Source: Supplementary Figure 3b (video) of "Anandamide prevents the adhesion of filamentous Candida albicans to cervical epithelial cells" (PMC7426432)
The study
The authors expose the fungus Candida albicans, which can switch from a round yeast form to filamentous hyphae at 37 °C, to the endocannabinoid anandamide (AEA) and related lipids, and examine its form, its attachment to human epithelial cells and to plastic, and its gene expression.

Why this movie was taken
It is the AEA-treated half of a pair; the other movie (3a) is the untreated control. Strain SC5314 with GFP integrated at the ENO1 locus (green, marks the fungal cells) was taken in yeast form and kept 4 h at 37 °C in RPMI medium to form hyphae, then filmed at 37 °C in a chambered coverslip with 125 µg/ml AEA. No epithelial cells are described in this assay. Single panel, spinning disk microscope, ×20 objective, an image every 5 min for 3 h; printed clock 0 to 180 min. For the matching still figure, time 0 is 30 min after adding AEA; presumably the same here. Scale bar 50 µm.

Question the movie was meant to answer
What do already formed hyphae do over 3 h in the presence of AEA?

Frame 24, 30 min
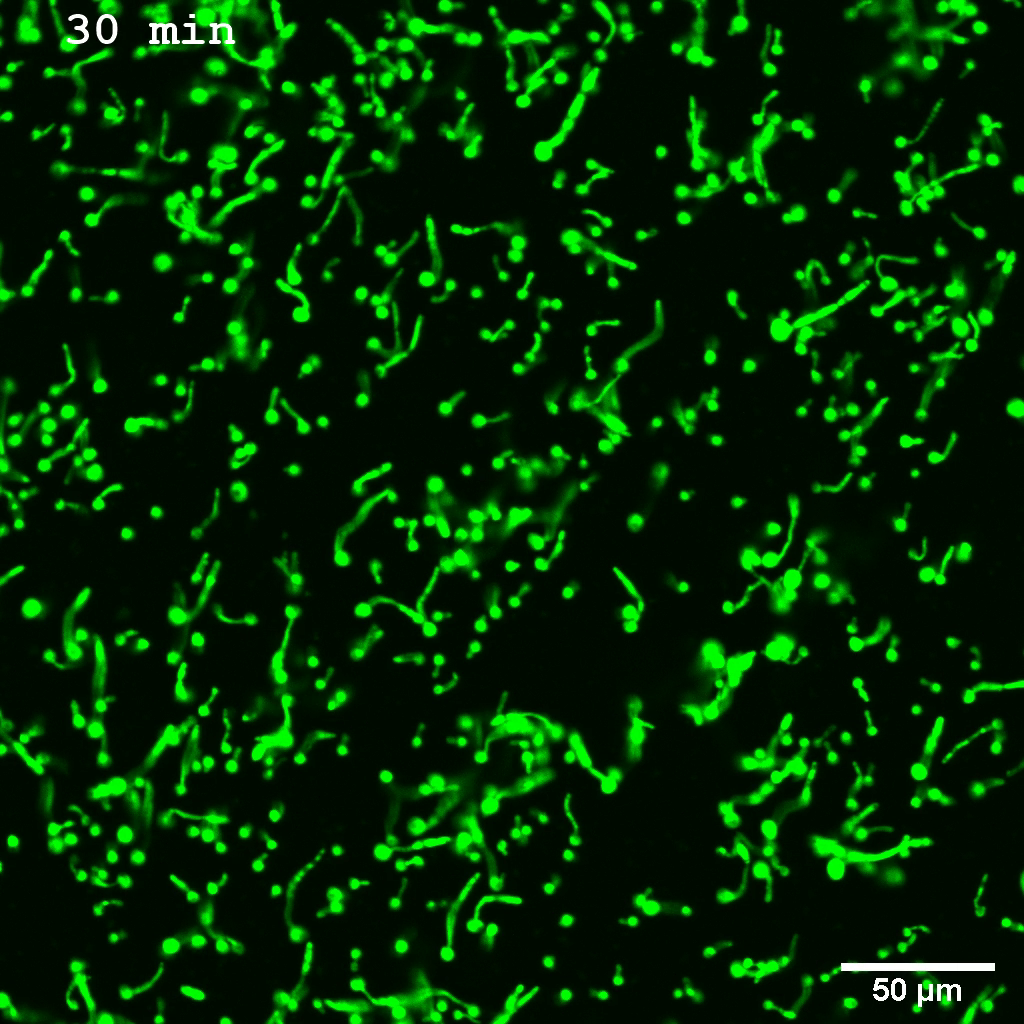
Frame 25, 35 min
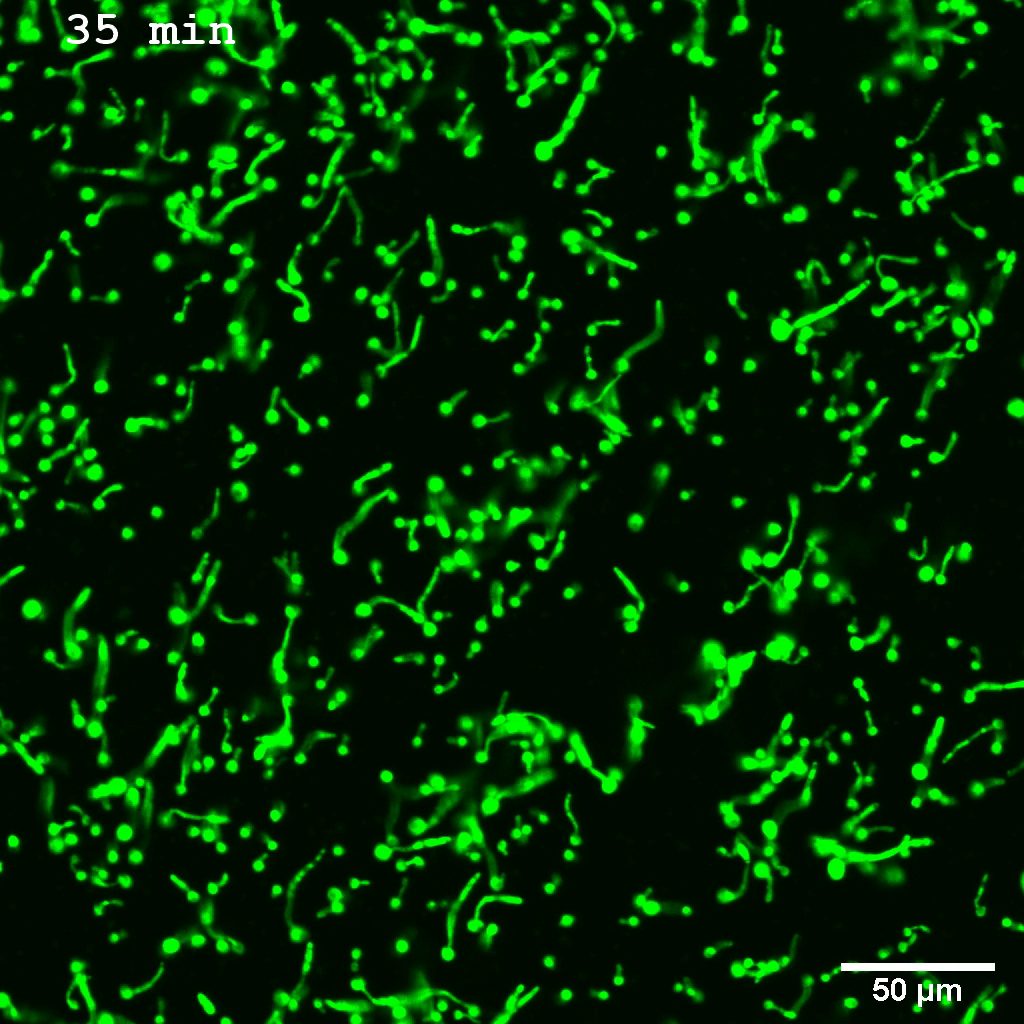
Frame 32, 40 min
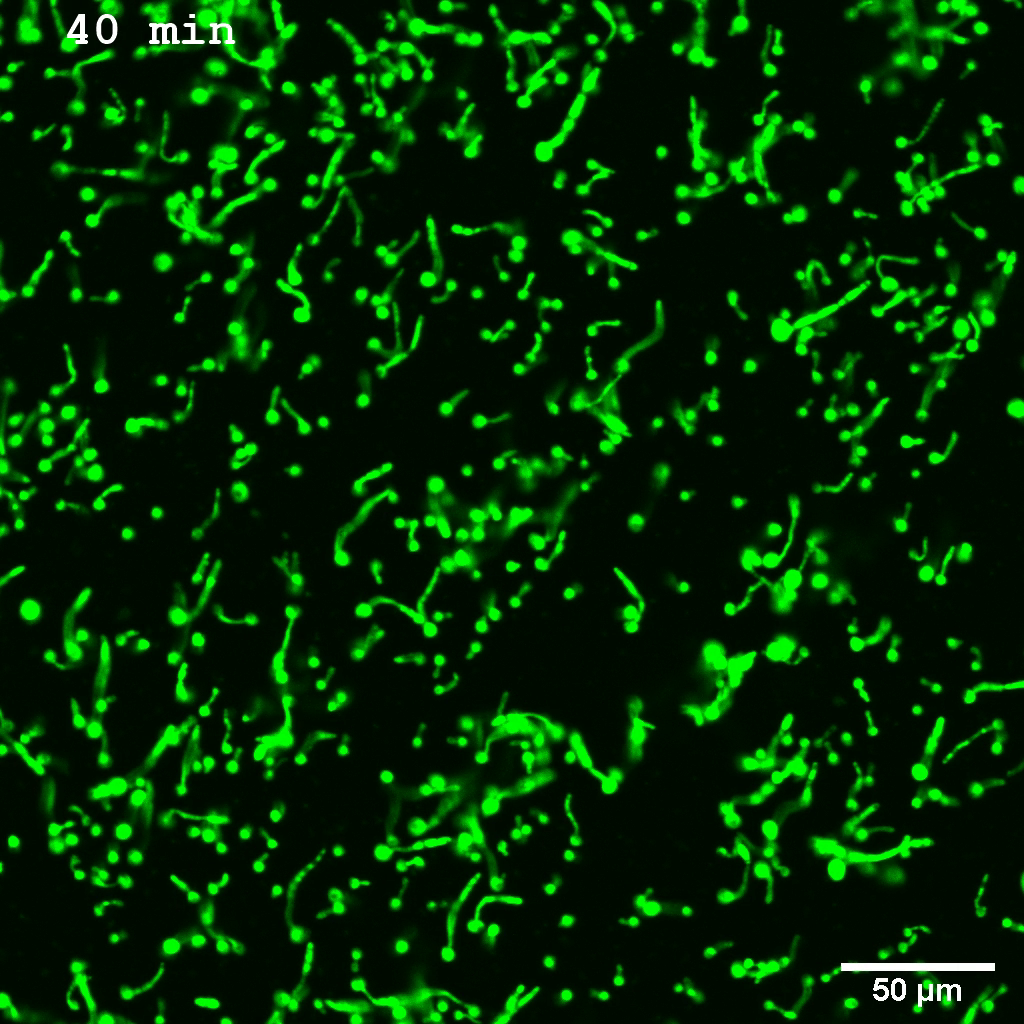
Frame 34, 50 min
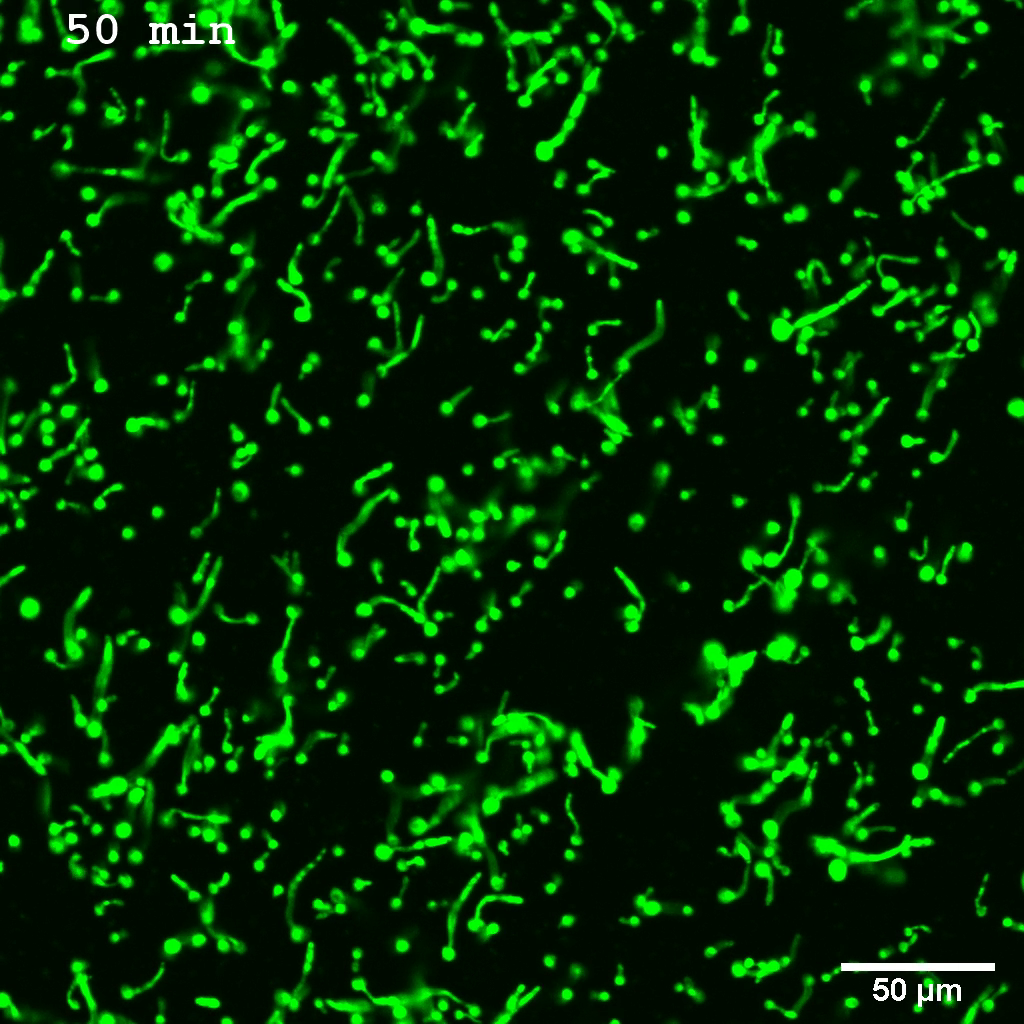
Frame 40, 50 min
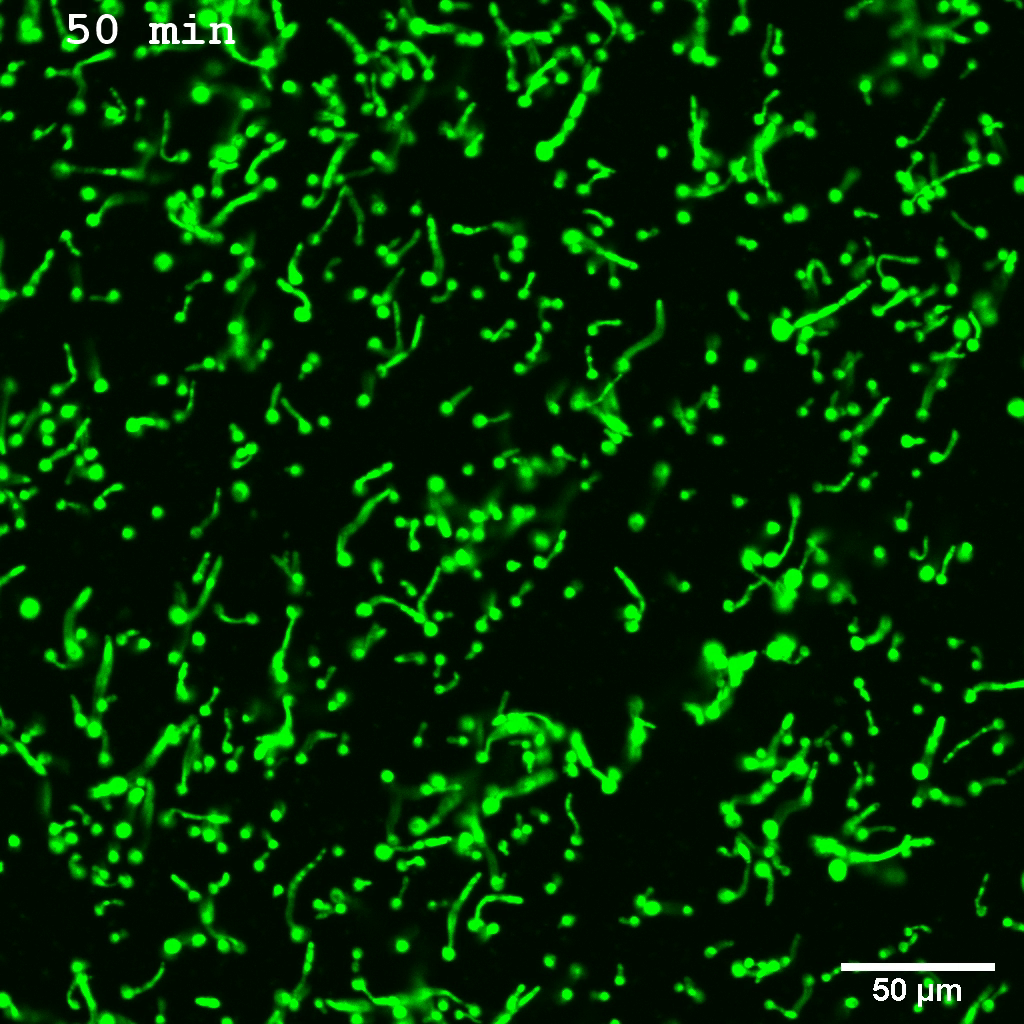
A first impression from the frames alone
Tip growth pauses, restarts nearly together in scattered cells, then fades. No followed tip clearly advances for about the first 30 min. A subset then extends from about 35-60 min at about 0.07-0.1 µm/min, slows after about 110 min, and is near zero at the end. Separated cells share this timing, which suggests a common cause rather than chance. A drug that simply slowed growth would not be expected to give a late start. Possible causes are adaptation to AEA, falling free AEA through uptake, hydrolysis or binding to plastic, or recovery from mounting and warming. The fading could come from nutrients, light or vacuolation. In the companion control, some tips advance from the first minutes, which makes a purely instrumental start less likely but does not exclude it.

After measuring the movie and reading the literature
Drug-stalled Candida hyphae start growing late, then slow
In the only film of Candida hyphae kept in anandamide, no measured tip grew between 10 and 20 minutes (0 of 105), yet by 90-100 minutes 30 of 178 were growing, at about half the untreated speed, before most slowed again; in the single untreated film 34 of 117 tips already grew in the first ten minutes.

Limits first: there is one treated and one control field, no vehicle film, no washout, and filming starts after anandamide (AEA) was added. Cause, mechanism and growth before the arrest are therefore inferred.

Hyphae grow at their tips, so tip position shows directly whether AEA has stopped them. The paper says most hyphae ceased growing, citing this movie. The movie shows more.

Its 109 frames hold 29 real time points. After drift correction I compared every stable thin tube end with itself ten to twenty minutes later. In AEA, 0 of 105 tips advance at 10-20 min but 30 of 178 at 90-100 min; the share rises from about 30 min, peaks at 80-100 and falls to 2% at 170-180 min. In the control 34 of 117 tips already advance in the first ten minutes, and there is no hump. The method therefore sees early growth when it exists. The difference survives matching for local density (0/87 against 19/76) and for short tubes (0/65 against 7/57).

Kymographs show apices that stay still and then extend while marks behind them stay fixed. Median onset is 38 min in 33 clean growers, then 0.065 um/min against 0.126 in control. The start is spread: of 35 tracked tips, 10 had gained 1 um by 50 min, 24 by 80 and 34 by 110; 29 slow late, but 12 still move at the end. So 'nearly together' and 'near zero' are only loosely right. Onset has no spatial pattern. Brightness and sharpness are steady, so focus and bleaching do not explain it.

The best reading is a temporary AEA-linked arrest that some tips escape. A warming lag is less likely because control tips grow at once and hyphal rate changes moderately with temperature near 37 C. Against the reading, many control growers also start late, and onset alone does not differ at one threshold. Adaptation and falling free AEA cannot be separated; efflux genes raised at 2 h and unchanged 24 h biofilm fit either. The fade is real but partial, and the control also weakens late.

The printed stills stop at 90 min and are too coarse. The nearest known result is transient peroxide arrest and resumption in C. albicans yeast cells; regrowth after drug lysis is known in Aspergillus. This is a new case of a known kind, useful because it qualifies the claim that hyphae simply stop.

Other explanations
Mounting or warming lag (about 12%). FOR: both wells are settling early and some control tips start late. AGAINST: 34/117 control tips advance at 0-10 min; hyphal rate changes only from 324 to 420 nm/min between 35 and 37.5 C, so near-zero growth would need strong cooling of one well only.
Well-to-well difference, such as vehicle, position or hyphal batch (about 10%). FOR: one well each; the control has nearly twice the total fungal area; vehicle not stated for this assay. AGAINST: density- and length-matched comparison still gives 0/87 and 0/65. Total cell load per well and vehicle remain unexcluded.
Focus, settling or codec artefact (about 3%). AGAINST: fixed landmarks behind moving apices, steady brightness and sharpness, real image changes at the early time points, and the same tracker sees early control growth.
For the fade only: nutrients, light or crowding. FOR: control also weakens after 150 min (0.39 to 0.21-0.28 of tips). AGAINST: AEA falls from about 110 min, earlier. The control loses focus late, so the cause of the fade cannot be told.
Vacuolation or renewed AEA action: not tested.

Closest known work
Nearest, PMC5216027 (opened): hydrogen peroxide causes a transient G1 arrest in C. albicans with Hog1-dependent resumption. Same: stress, arrest, resumption over tens of minutes to hours. Differs: yeast-form cell cycle (germ tubes rare), another agent, no tip tracking. Left as new: late tip growth of hyphae kept in AEA, measured tip by tip.
PMC7426432 (source, opened): same movie; reports arrest, not later growth.
PMC12884456 (opened): hyphae under perfused drug. AmBisome stops C. albicans tips within 15 min without recovery; A. fumigatus tips lysed by caspofungin resume after 45 min to 9 h. Differs: resumption follows lysis, constant drug, other fungus.
PMC7643834 (opened): AFM hyphal rates by temperature; fluconazole slows hyphae gradually to near stop by 3 h, the opposite course.
PMC13514643 (opened): AEA on non-albicans Candida; membrane, efflux and ROS effects. No hyphal recovery in the passages read.
PMC5515890 (opened by keyword; no match for recover, resume, transient): hyphal inhibitors acting on endocytosis.
PMC5597792 (farnesol; abstract only): translation block limiting filamentation.
Searches: checks. None reported AEA-treated hyphae growing again; the search covers open titles and abstracts only.

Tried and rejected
Arrival-time map of new pixels: good for finding tips but mixed with cells settling or tilting into focus. Part of the 'oblique tube' signal (x 490-510, y 390-450) is a blurred tube brightening into focus, not growth, and was not used as evidence. The first fixed-window tracker crashed at the image edge and was repeated. 
Measurements against the reading: control growers often start late too (9/21 with onset by 14 min); onset alone does not differ at threshold 80 (p 0.16; early-advance p 0.04) and 4/33 AEA growers moved >0.7 um between 10 and 30 min; 12/35 growers are not near zero at 150-180 min, and only 10/35 had gained 1 um by 50 min, so the start is spread. In fixed windows 10-80 and 10-100 min the control's share of advance by 30 min is also low (0.19, 0.17, against 0.07, 0.06 in AEA). The control's late rates are not a clean comparison for the fade because its focus falls. The last search was refused.

